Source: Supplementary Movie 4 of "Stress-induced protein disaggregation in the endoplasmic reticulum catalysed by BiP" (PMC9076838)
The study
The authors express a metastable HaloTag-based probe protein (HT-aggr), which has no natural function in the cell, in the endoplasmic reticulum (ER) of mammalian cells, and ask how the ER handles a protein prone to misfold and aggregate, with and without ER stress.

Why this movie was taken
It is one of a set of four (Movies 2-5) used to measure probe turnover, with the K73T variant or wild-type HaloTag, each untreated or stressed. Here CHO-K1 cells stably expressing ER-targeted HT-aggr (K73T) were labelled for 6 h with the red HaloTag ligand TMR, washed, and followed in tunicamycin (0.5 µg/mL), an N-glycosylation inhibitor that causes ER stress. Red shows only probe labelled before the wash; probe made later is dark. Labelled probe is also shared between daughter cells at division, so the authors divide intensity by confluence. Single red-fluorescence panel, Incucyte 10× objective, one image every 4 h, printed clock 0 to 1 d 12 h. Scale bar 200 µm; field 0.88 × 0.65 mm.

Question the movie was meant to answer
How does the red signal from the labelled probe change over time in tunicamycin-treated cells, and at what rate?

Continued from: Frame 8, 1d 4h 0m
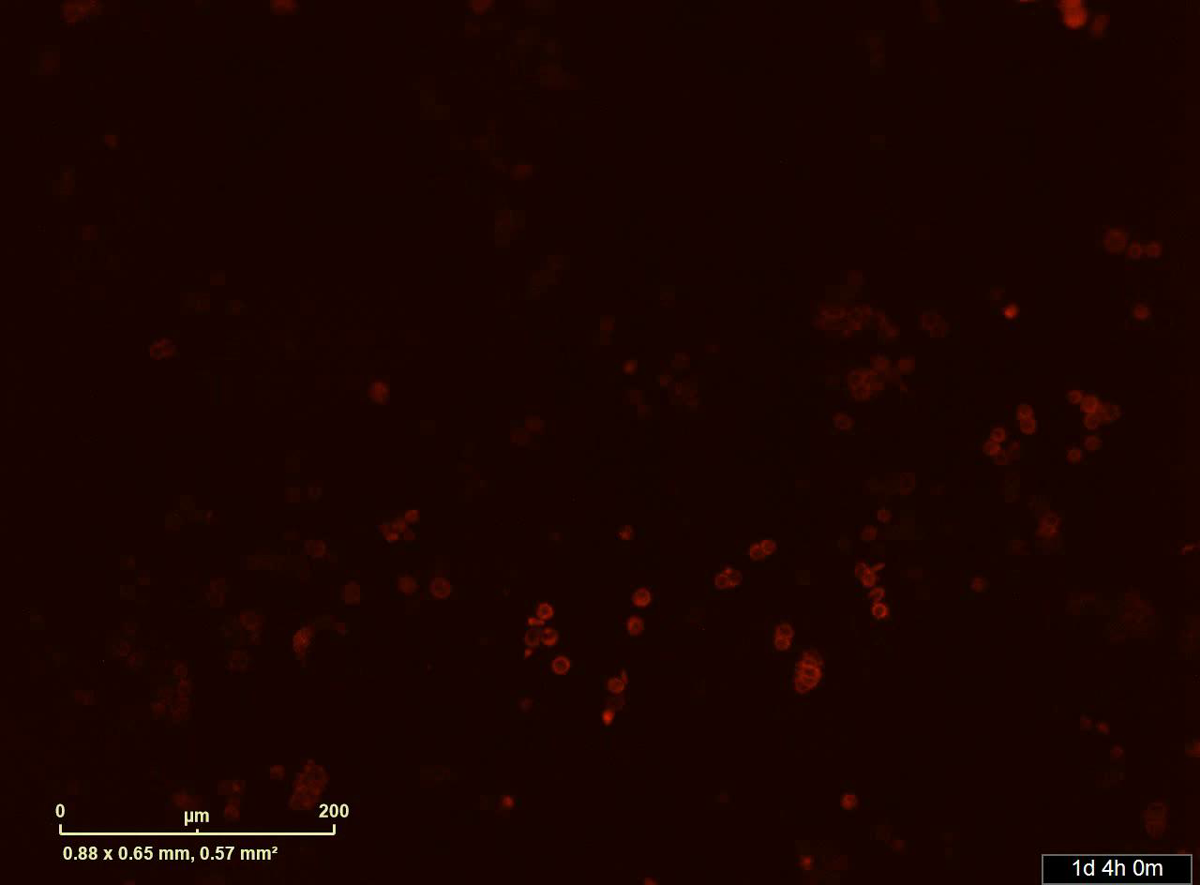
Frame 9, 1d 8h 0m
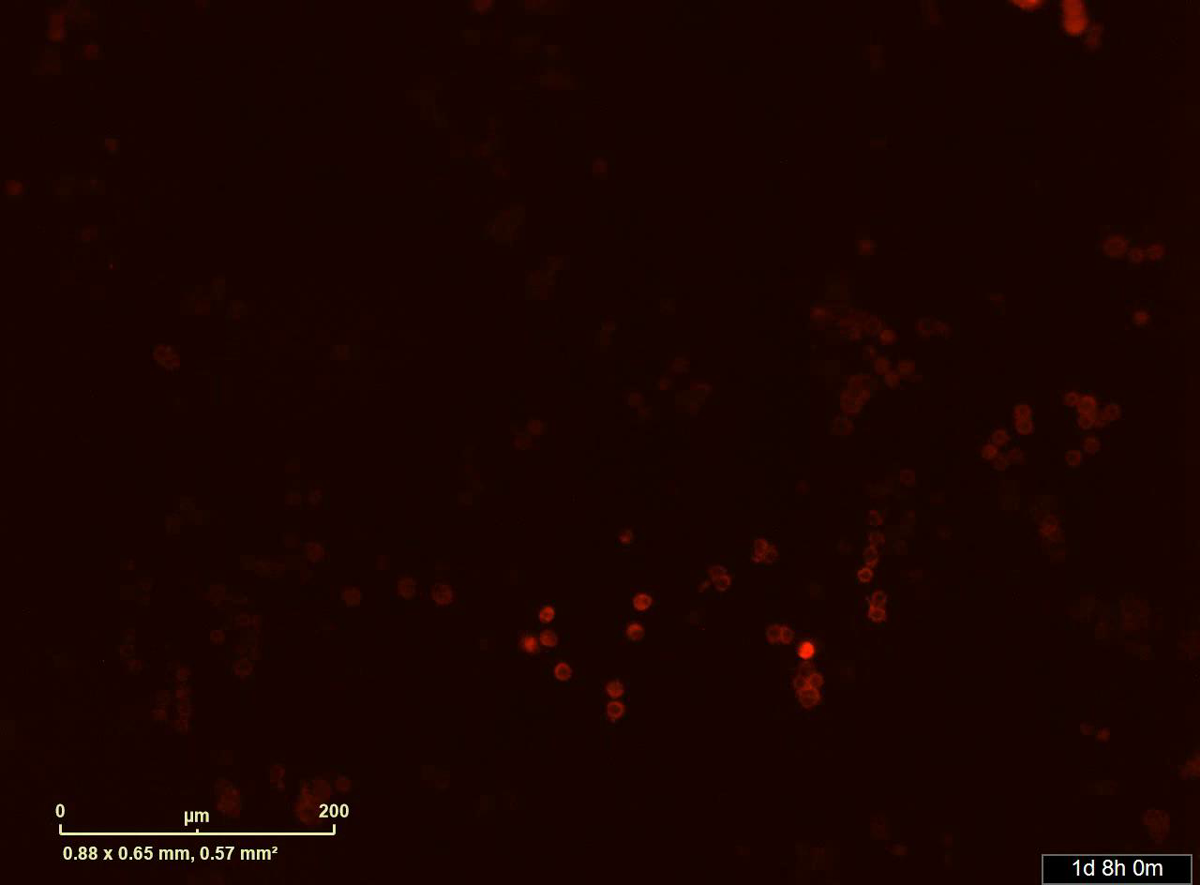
The cells that had changed shape have rounded up again with their probe intact. In the four-cell chain, the faint ring and its bright side bodies have been replaced by one compact, filled cell holding about the same label as all of them together, so the pieces probably belonged to that cell and were drawn back in. Its lost dark centre could mean entry into mitosis or a shift of focus. The lower doublet is two similar ringed cells, again with an unchanged total. Apoptotic fragmentation is therefore less likely for both.

These lower-field cells hold nearly all of their starting label at 32 hours, so net ER clearance remains slow in them. Above the lower-right cluster there is now a very bright, compact cell without a dark centre. It carries two to three times the label of an ordinary chain cell, while the cluster and the pair beside it have together lost only a small fraction of that amount. Rounding or condensation of a local cell cannot supply so much, so it is probably a loose, highly loaded cell that landed there. Several compact cells and the small group that appeared four hours ago have gone, as expected of drifting cells, which perturb total signal without any turnover.

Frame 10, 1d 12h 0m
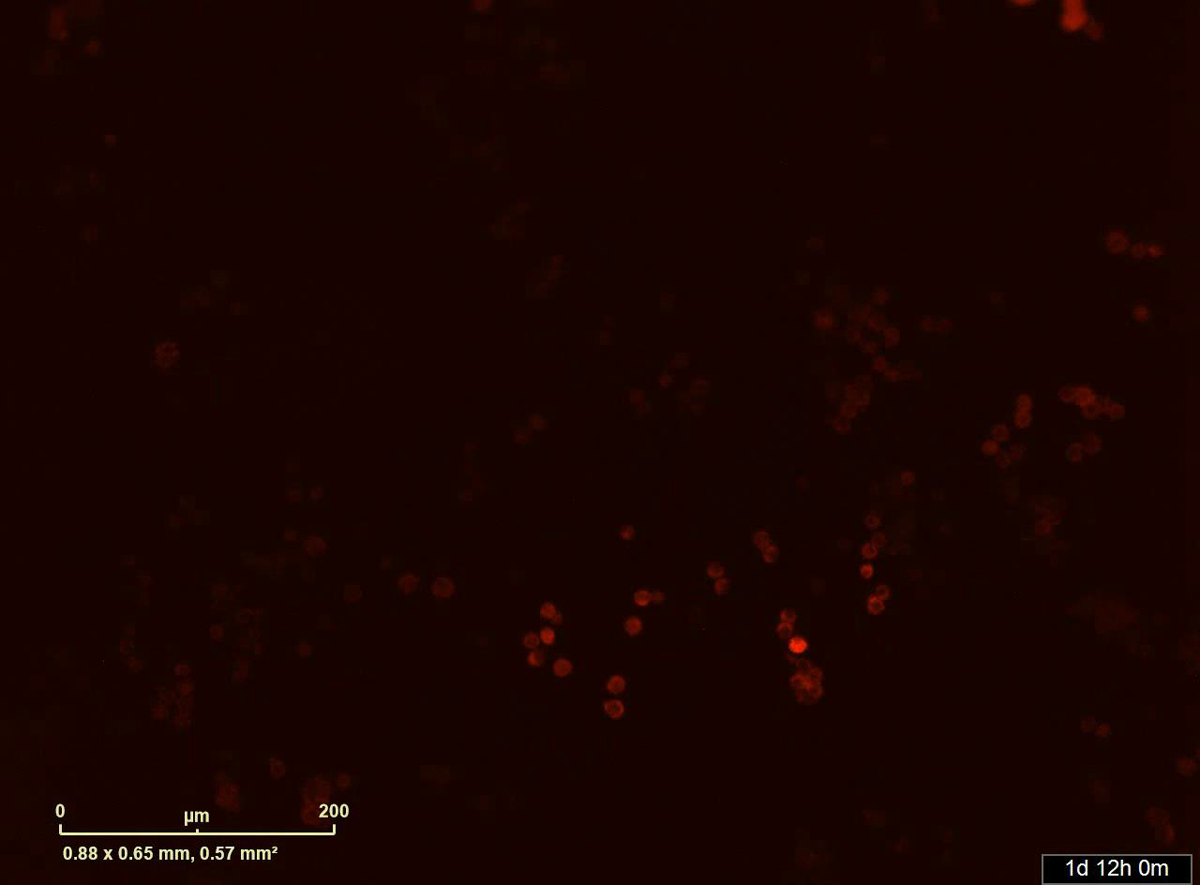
Division is still sharing out the old probe at 36 hours, so tunicamycin never imposed a complete cell-cycle arrest here, although it may have slowed the cells. The brightest-filled cell of the four-cell chain has probably divided: two smaller, dimmer labelled cells now sit in its place, and together they hold about the label it held four hours ago. That fits my suggestion that it was rounding for mitosis. A small labelled body beside a nearby single cell could be a protrusion, fragment or unequal sister.

The very bright compact cell above the lower-right cluster has stayed bright and without a dark centre for four hours. Mitotic rounding normally lasts about an hour, so a loose arrival, perhaps dying, remains likeliest. Its neighbouring pair has turned around, and the cluster below stays loosely packed and dim.

The lower doublet keeps its number and nearly all of its signal, while right-hand groups are dimmer and blurrier per cell, mostly through spreading and focus. Across the chase, four tracked lower-field lineages keep about 96% of their starting label while their labelled area grows by about half. Division and cell spreading therefore explain nearly all the visible dimming, and net clearance from the ER is too slow to detect in these cells. A little residual dye labelling new probe could hide some loss. A half-life needs confluence, and any tunicamycin effect needs the untreated movie.

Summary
HT-aggr K73T is held in the ER, where it can be degraded by ERAD or lysosomes, exported, aggregated, or shared between sisters at division. TMR is meant to mark only probe made before the wash. At 0 h it forms perinuclear rings in the brightest cells, with large cell-to-cell differences in load. By 8 h several bright single cells have become pairs of labelled sisters. One lower-field founder appears as two cells at 4 h and two doublets by 20 h, so two rounds of division are possible in tunicamycin; other pairs keep their number to 36 h. As cells multiply and spread they dim, but four tracked lower-field lineages together keep about 96% of their starting label at 36 h over about 1.5 times the labelled area. Between 24 and 28 h the field jumps by about 50 µm and loose labelled material appears, as it also does in the wild-type probe movie with tunicamycin, so plate disturbance is likely. No persistent large puncta and no abrupt, lasting emptying were seen, although 10× would miss small aggregates.

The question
Brightness per cell declines gradually, but total label in the best-tracked lineages hardly changes, so the decline is mainly dilution and spreading, with net degradation or export too slow to detect. Field-wide, signal per labelled area is about 20–29% lower at 36 h, depending on the cut-off and leaving out one bright arrival. As an exponential fit that is roughly 0.008–0.011 per hour, a halving time of about 65–90 h. This is not the probe half-life, because labelled area also grows as cells spread and is not the confluence used by the authors, which is not shown. In the untreated K73T movie total signal rises about 3.5- to 4-fold by 32 h and one isolated lineage rises about threefold, which a closed cohort cannot do. Residual dye labelling new probe, focus or display could contribute, and might hide loss here too. These movies alone therefore do not show whether tunicamycin slows or speeds turnover.

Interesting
First, labelled lineages divide unequally under stress. One founder probably gave four cells by 20 h, while the lower doublet present at 8 h still has two cells at 36 h. Division also looks slower than without tunicamycin, where one isolated cell gave at least seven by 24 h. I am moderately sure of the counts, not the cause; track lineages with a nuclear marker and a CHOP or cell-cycle reporter, with and without tunicamycin.

Second, the untreated lineage gains label as it multiplies. Ongoing labelling by retained dye is my first guess, with low confidence; adding a dark HaloTag blocker after the wash, or blocking translation, would test it. If confirmed, the apparent turnover would also depend on how fast each culture makes new probe, which tunicamycin may change.

Third, two cells at 28 h seem to break into faint and compact bright parts, yet each lineage keeps its total and rounded cells are back at 32 h. In contrast, the very bright cell beside the lower-right cluster adds far more label than its neighbours lose, so it probably arrived from elsewhere. I am moderately sure of both; faster imaging with a membrane marker and a cell-integrity dye would separate blebbing, mitosis and loose cells.

